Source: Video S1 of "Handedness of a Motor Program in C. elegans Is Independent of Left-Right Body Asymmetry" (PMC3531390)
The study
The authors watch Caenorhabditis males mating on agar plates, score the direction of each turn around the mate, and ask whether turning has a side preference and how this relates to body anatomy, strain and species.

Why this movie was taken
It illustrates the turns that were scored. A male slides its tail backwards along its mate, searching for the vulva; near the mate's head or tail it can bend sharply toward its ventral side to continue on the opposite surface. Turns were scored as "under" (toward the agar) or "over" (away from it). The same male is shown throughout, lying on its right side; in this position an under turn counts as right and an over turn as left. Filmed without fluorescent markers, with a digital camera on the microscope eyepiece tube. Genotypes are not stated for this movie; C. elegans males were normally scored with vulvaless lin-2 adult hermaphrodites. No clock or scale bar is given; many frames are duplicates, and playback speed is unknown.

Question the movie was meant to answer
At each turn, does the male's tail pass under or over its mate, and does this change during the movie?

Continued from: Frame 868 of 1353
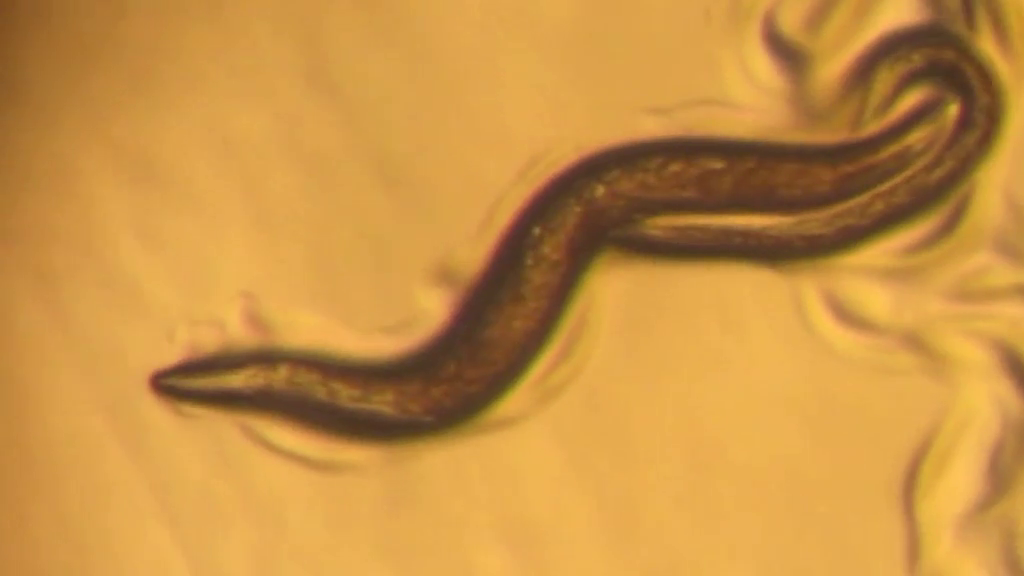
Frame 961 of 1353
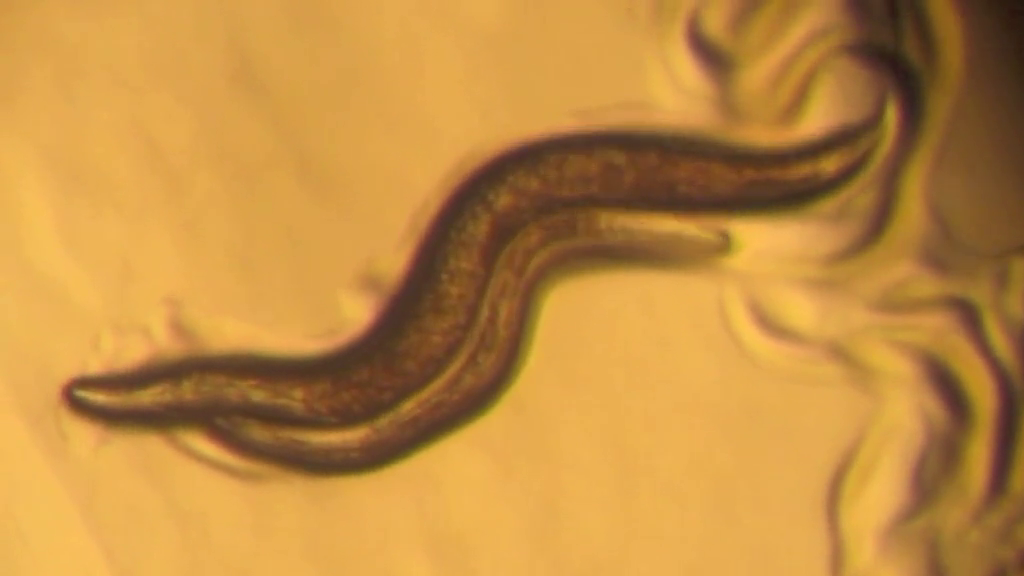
The male has fed his whole body through the bend and is backing along his mate's flank to her probable head, continuing the scan. His tail advances past her midbody to where her head region narrows. His other end slips around her tail, comes free and trails along the same flank. Its pale, tapered interior fits a head with pharynx. Body-wall muscle probably drives the reversal, while ventral tail posture keeps him following her curves. He makes no sustained vulva stop.

His withdrawal bares her finely tapered tail, confirming which end he rounded. A dark arc persists around it, probably a groove or fluid edge left by his loop; because it remains after he has gone, an outer contour alone is a poor guide to which worm is on top, and the better sign at that turn was his inner edge cutting across her tail.

Her head bends and straightens before he reaches its tip, showing independent movement. The next turn has not begun.

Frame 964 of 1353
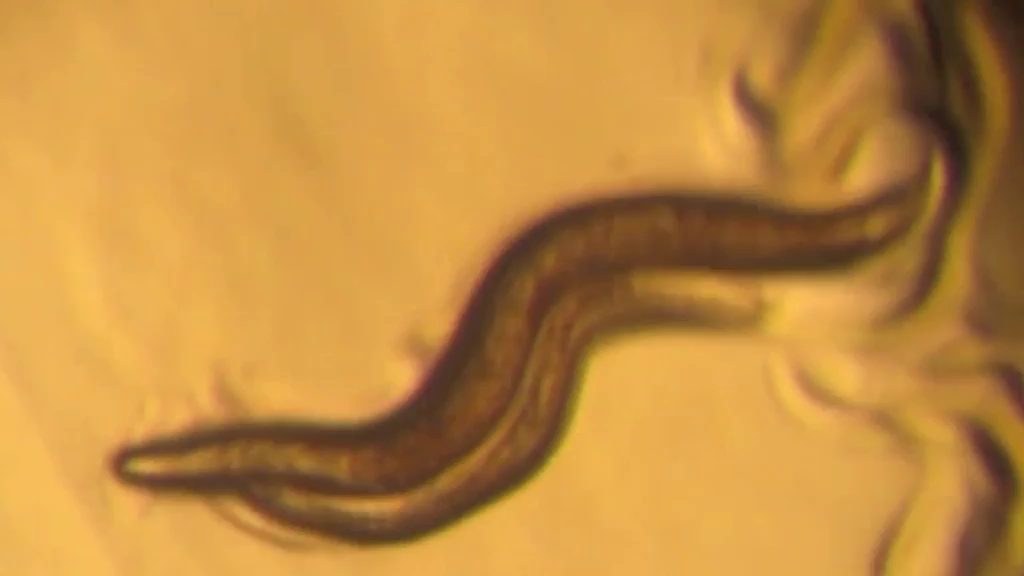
The male has not visibly moved on to a new phase: he still lies flush along his mate's flank with his tail just short of her probable head, and the next turn has not begun. Both worms and the surrounding grooves shift together by similar amounts, so nearly all of the change is the plate being recentred, not crawling. Relative to her, his head end may have slipped slightly farther from her tail tip, as slow reversing would produce, but motion blur softens the outlines and the difference is too small to count as an advance.

The pair's shared curve survives the shift, which fits contact being held steadily, probably by ventral tail tone with ray input. The interval is too brief to tell a pause from slow scanning, and it gives no evidence of a vulva response. With no part of his tail beyond her head, under or over cannot be scored.

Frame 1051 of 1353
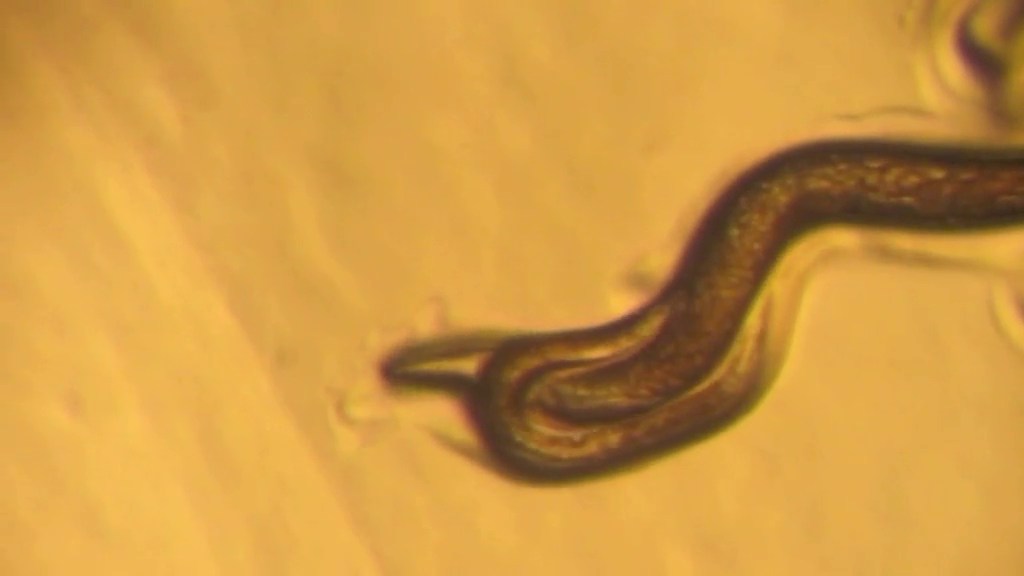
The male has turned round his mate's probable head and is backing along her opposite flank, this time probably passing over her (left). His tail reaches her tip, curls sharply across it, then advances down the new side as his slender head end is drawn along the old flank toward the loop, leaving a pale outline behind. Ray contact with her narrowing end probably triggers the ventral bend, with tail muscles holding the curve while reversal feeds his body through it.

His granular body and both of his edges run unbroken across her, while her outline is interrupted there and reappears beyond the loop. This matches the two preceding turns, made around the time the over label was shown, though no label scores this one.

Her tip first draws back and is hidden by the wrap, then pushes out again as the loop slips a little toward her midbody. The agar marks barely move, so both worms are really moving. He makes no visible vulva stop.

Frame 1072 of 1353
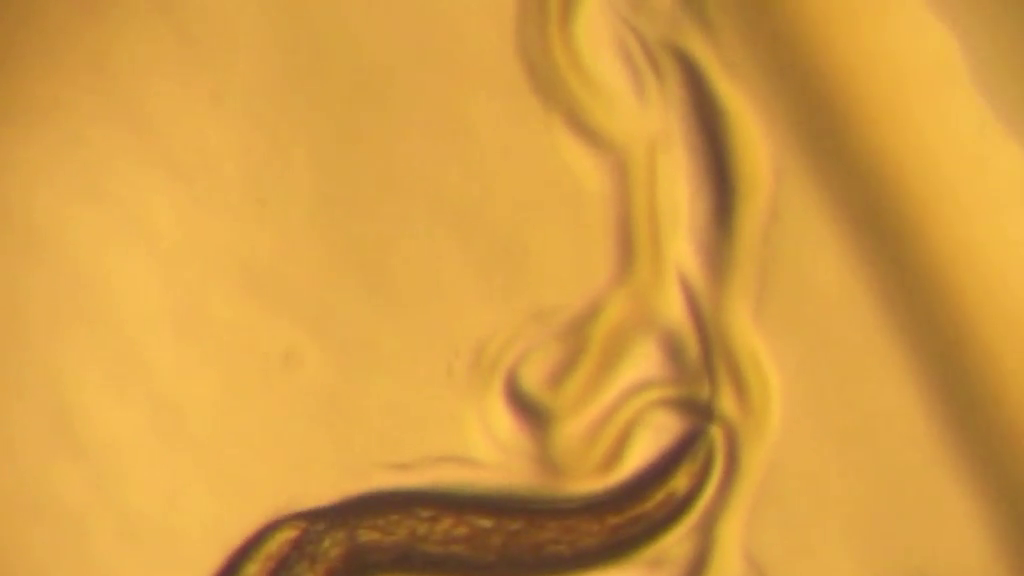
The male continues backing along his mate's new flank toward her tail, so he is scanning again after the turn at her head rather than starting another. Measured against a fixed speck on the agar beside her, the pale, tapering part of his tail end moves steadily up her flank. On her other side his slender head end slips toward the loop, vacating the pale outline it had occupied. Body-wall muscle probably drives this reversal, with ray contact and ventral tail tone keeping him pressed to her.

The large shift late in the interval carries worms and tracks together, so it is recentring. It takes the loop out of view, leaving the probable over (left) turn unconfirmed, and exposes her narrow tail free of him. Her tail barely moves against the looping tracks there, which fit his earlier turns at this end.

His tail still has a long stretch of her flank to cover. I see no vulva stop, and no new crossing to score.

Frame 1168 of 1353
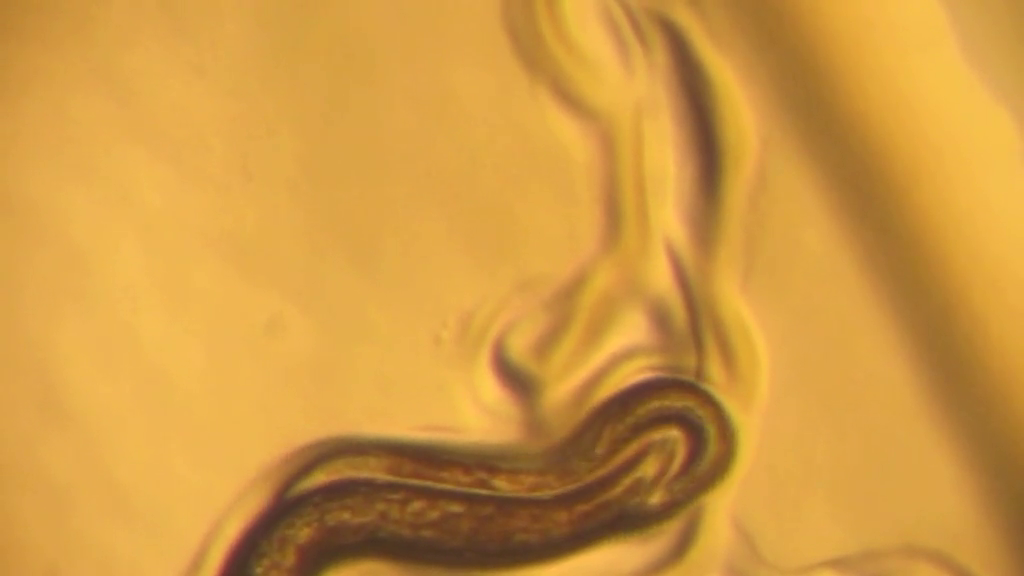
The male has finished scanning this flank and is turning round his mate's tail, starting to search the opposite side again. His pale, tapering tail end slides steadily along her, slows slightly as it nears her narrow tip, then curls sharply across it and begins to double back. Ray neurons probably detect her tapering body, and ventral tail muscles make the bend while body-wall muscle keeps him reversing. His slender head end has now followed along the old flank, leaving a pale outline behind it, so his whole body is still moving backward. He makes no visible vulva stop.

As the curl forms, both of his edges run unbroken across her tail, and her tapering outline stops at his inner edge with her tip hidden beneath. This fits passage over her (left), as at the previous tail turn, although no label scores it. The fine line beyond her tail stays with the agar tracks despite the wrap, supporting a groove rather than her tail spike.

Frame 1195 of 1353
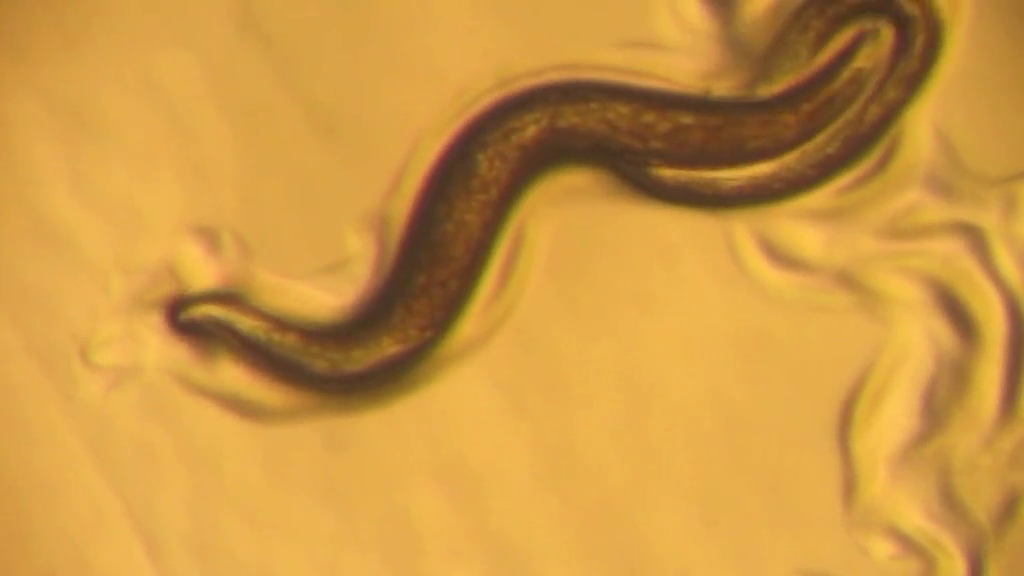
The male is completing the turn at his mate's tail and backing along her opposite flank, so the vulva search resumes there. His pale tail end lengthens steadily from the loop toward her midbody, while his slender head end slides along the old flank toward the loop and leaves a pale outline behind. These opposite movements fit continued reversal driven by body-wall muscle, with ventral tail muscles probably holding the curve and ray contact keeping him against her. He makes no visible vulva stop.

His mate's head, which is free of him, first curves back and then straightens outward. It leaves marks in the agar where it had been, so she is moving independently; the larger shift of worms and tracks together is recentring.

Her narrowing tail disappears inside the loop while his outer edge stays continuous where visible. This still fits over (left), but the loop is partly out of view and no label scores it, so the turn remains unconfirmed.

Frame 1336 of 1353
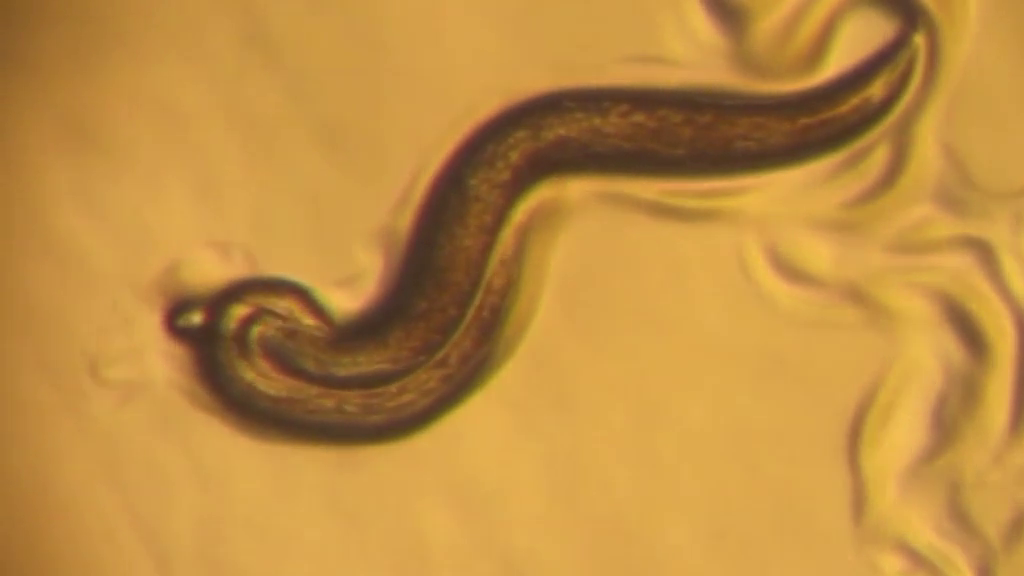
The male has finished scanning this flank and is turning round his mate's head, probably passing over her (left). His tail slides steadily down her side without a visible vulva stop, then bends sharply just behind her tip, a quicker phase than the approach, and begins doubling back along the opposite flank. Ray input from her narrowing head probably recruits the ventral tail muscles, while body-wall muscle keeps reversing him. His slender head end meanwhile leaves her tail and trails along the flank toward the new bend, baring her tapered tail. The agar tracks stay nearly fixed, so this is real crawling.

As his tail crosses, its edges interrupt her outline and her small tip reappears beyond, which favours over, as in the previous head turn, though no label confirms it. Every readable crossing in this second film sequence now looks like over, whereas the three in the first looked like under. That suggests runs of one side rather than strict alternation, with the switch hidden in the film's dissolve. Her head swings before the wrap, so she is still moving independently.

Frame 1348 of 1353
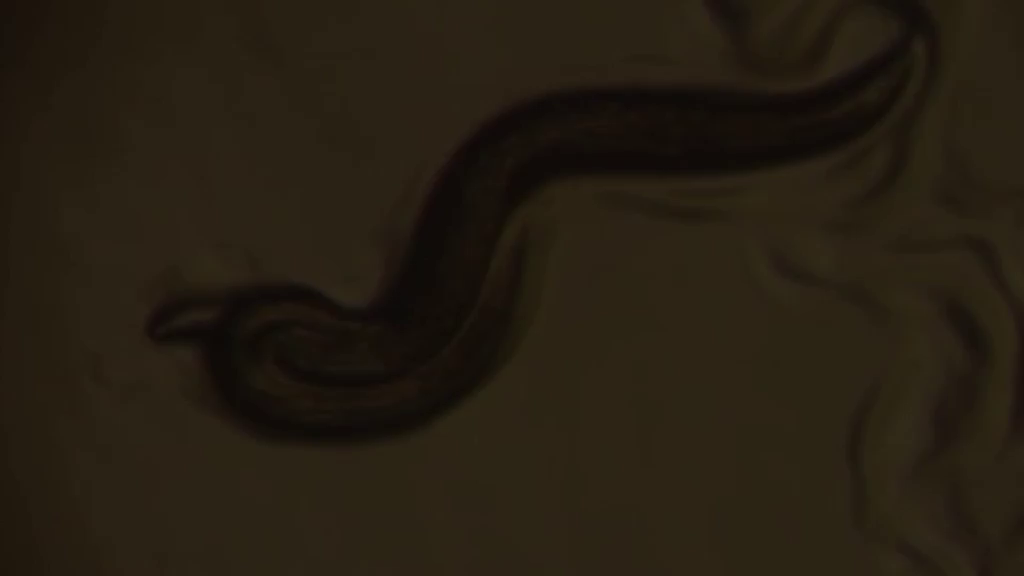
The male is carrying the turn at his mate's head to completion, his tail starting back along her opposite flank so the vulva search can resume there. The curled tail lengthens and flattens steadily against that flank, while his slender head end slips slightly toward the loop on the old side. That pairing fits continued reversal by body-wall muscle, with ventral tail muscles probably holding the bend. Her head tip pushes farther out beyond the loop, as at the previous head turn. She may be straightening it, or the wrap may be sliding toward her midbody. The agar tracks stay fixed, so both movements are real; the dimming is only the film fading out.

His outer edge still crosses her without a break and her outline resumes beyond it, favouring over (left), though no label appears. The answer is that this male's side changed: under in the first film sequence, over in the second. One label per sequence anchors this and the unlabelled crossings agree with it, but two edited excerpts of one male cannot show his overall preference.

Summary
The male searches his mate by crawling backward with his tail against her. In other work, ray neurons sense contact, and a tight ventral tail bend near her ends, promoted by serotonin acting on the diagonal muscles, carries the search to her opposite side (PMC8374539). Muscles and neurons are not resolved here. The tail goes first and the bend stays near one end while the rest of his body feeds through it, his head end leaving the old flank last (frames 76–103, 1051–1072).

The film is two sequences joined by a dissolve (about 670–694), with an unknown gap. In the first he turned at her probable head (about 25–76), her tail (205–244) and her head (463–547), and had just reached her tail again when it ended. In the second he was already bent round her head (694–733), then turned at her tail (796–853), head (997–1051), tail (1144–1168) and head (1306–1348). He never clearly stopped at a vulva, consistent with a vulvaless mate, though her genotype is not given. Times are frame numbers, since playback speed is unknown.

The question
Yes, the side changed: under (right) in the first sequence, over (left) in the second. The authors' labels, one per sequence (about 52–169 and 745–862), anchor this. The second label comes up after the head crossing and lasts through the tail turn, so it could score either.

The unlabelled crossings agree. In all three first-sequence turns her edges run unbroken through his loop, so she lies on top. In all five second-sequence turns his edges cut across her and hers are interrupted. These are readings of transmitted-light outlines, so probable rather than proven. The switch is not seen: it falls in the dissolve, with at least one unseen turn. Two edited excerpts of one male cannot establish a preference.

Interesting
1. At head turns on both sides the male bends behind her tip, which projects beyond the loop (76, 502, 706, 1051, 1348); at the later tail turns her thin tail is enclosed (853, 1168). The trigger may be her tapering or curvature, not her end itself. The position is clear, the cause a guess. Measure turn position on straight and curved immobilised mates, with and without ray ablation.

2. The male's turns come in runs, three probable unders then five probable overs, rather than alternating. He might tend to repeat his last side, or agar grooves, fluid edges or her posture might bias it. Confidence is low, because the editors may have chosen the excerpts for contrast. Score long, unedited series of consecutive turns with depth-resolved imaging on fresh, furrowed and differently moist agar.

3. The male's body behind the loop blurs during the over turn at her tail (820–853), and his head end lifts away from her flank (790–805 and again near 850). Climbing over her may cost him contact that passing under does not. The blur is clear, its cost a guess. Compare lost contacts and turn duration for under and over turns.

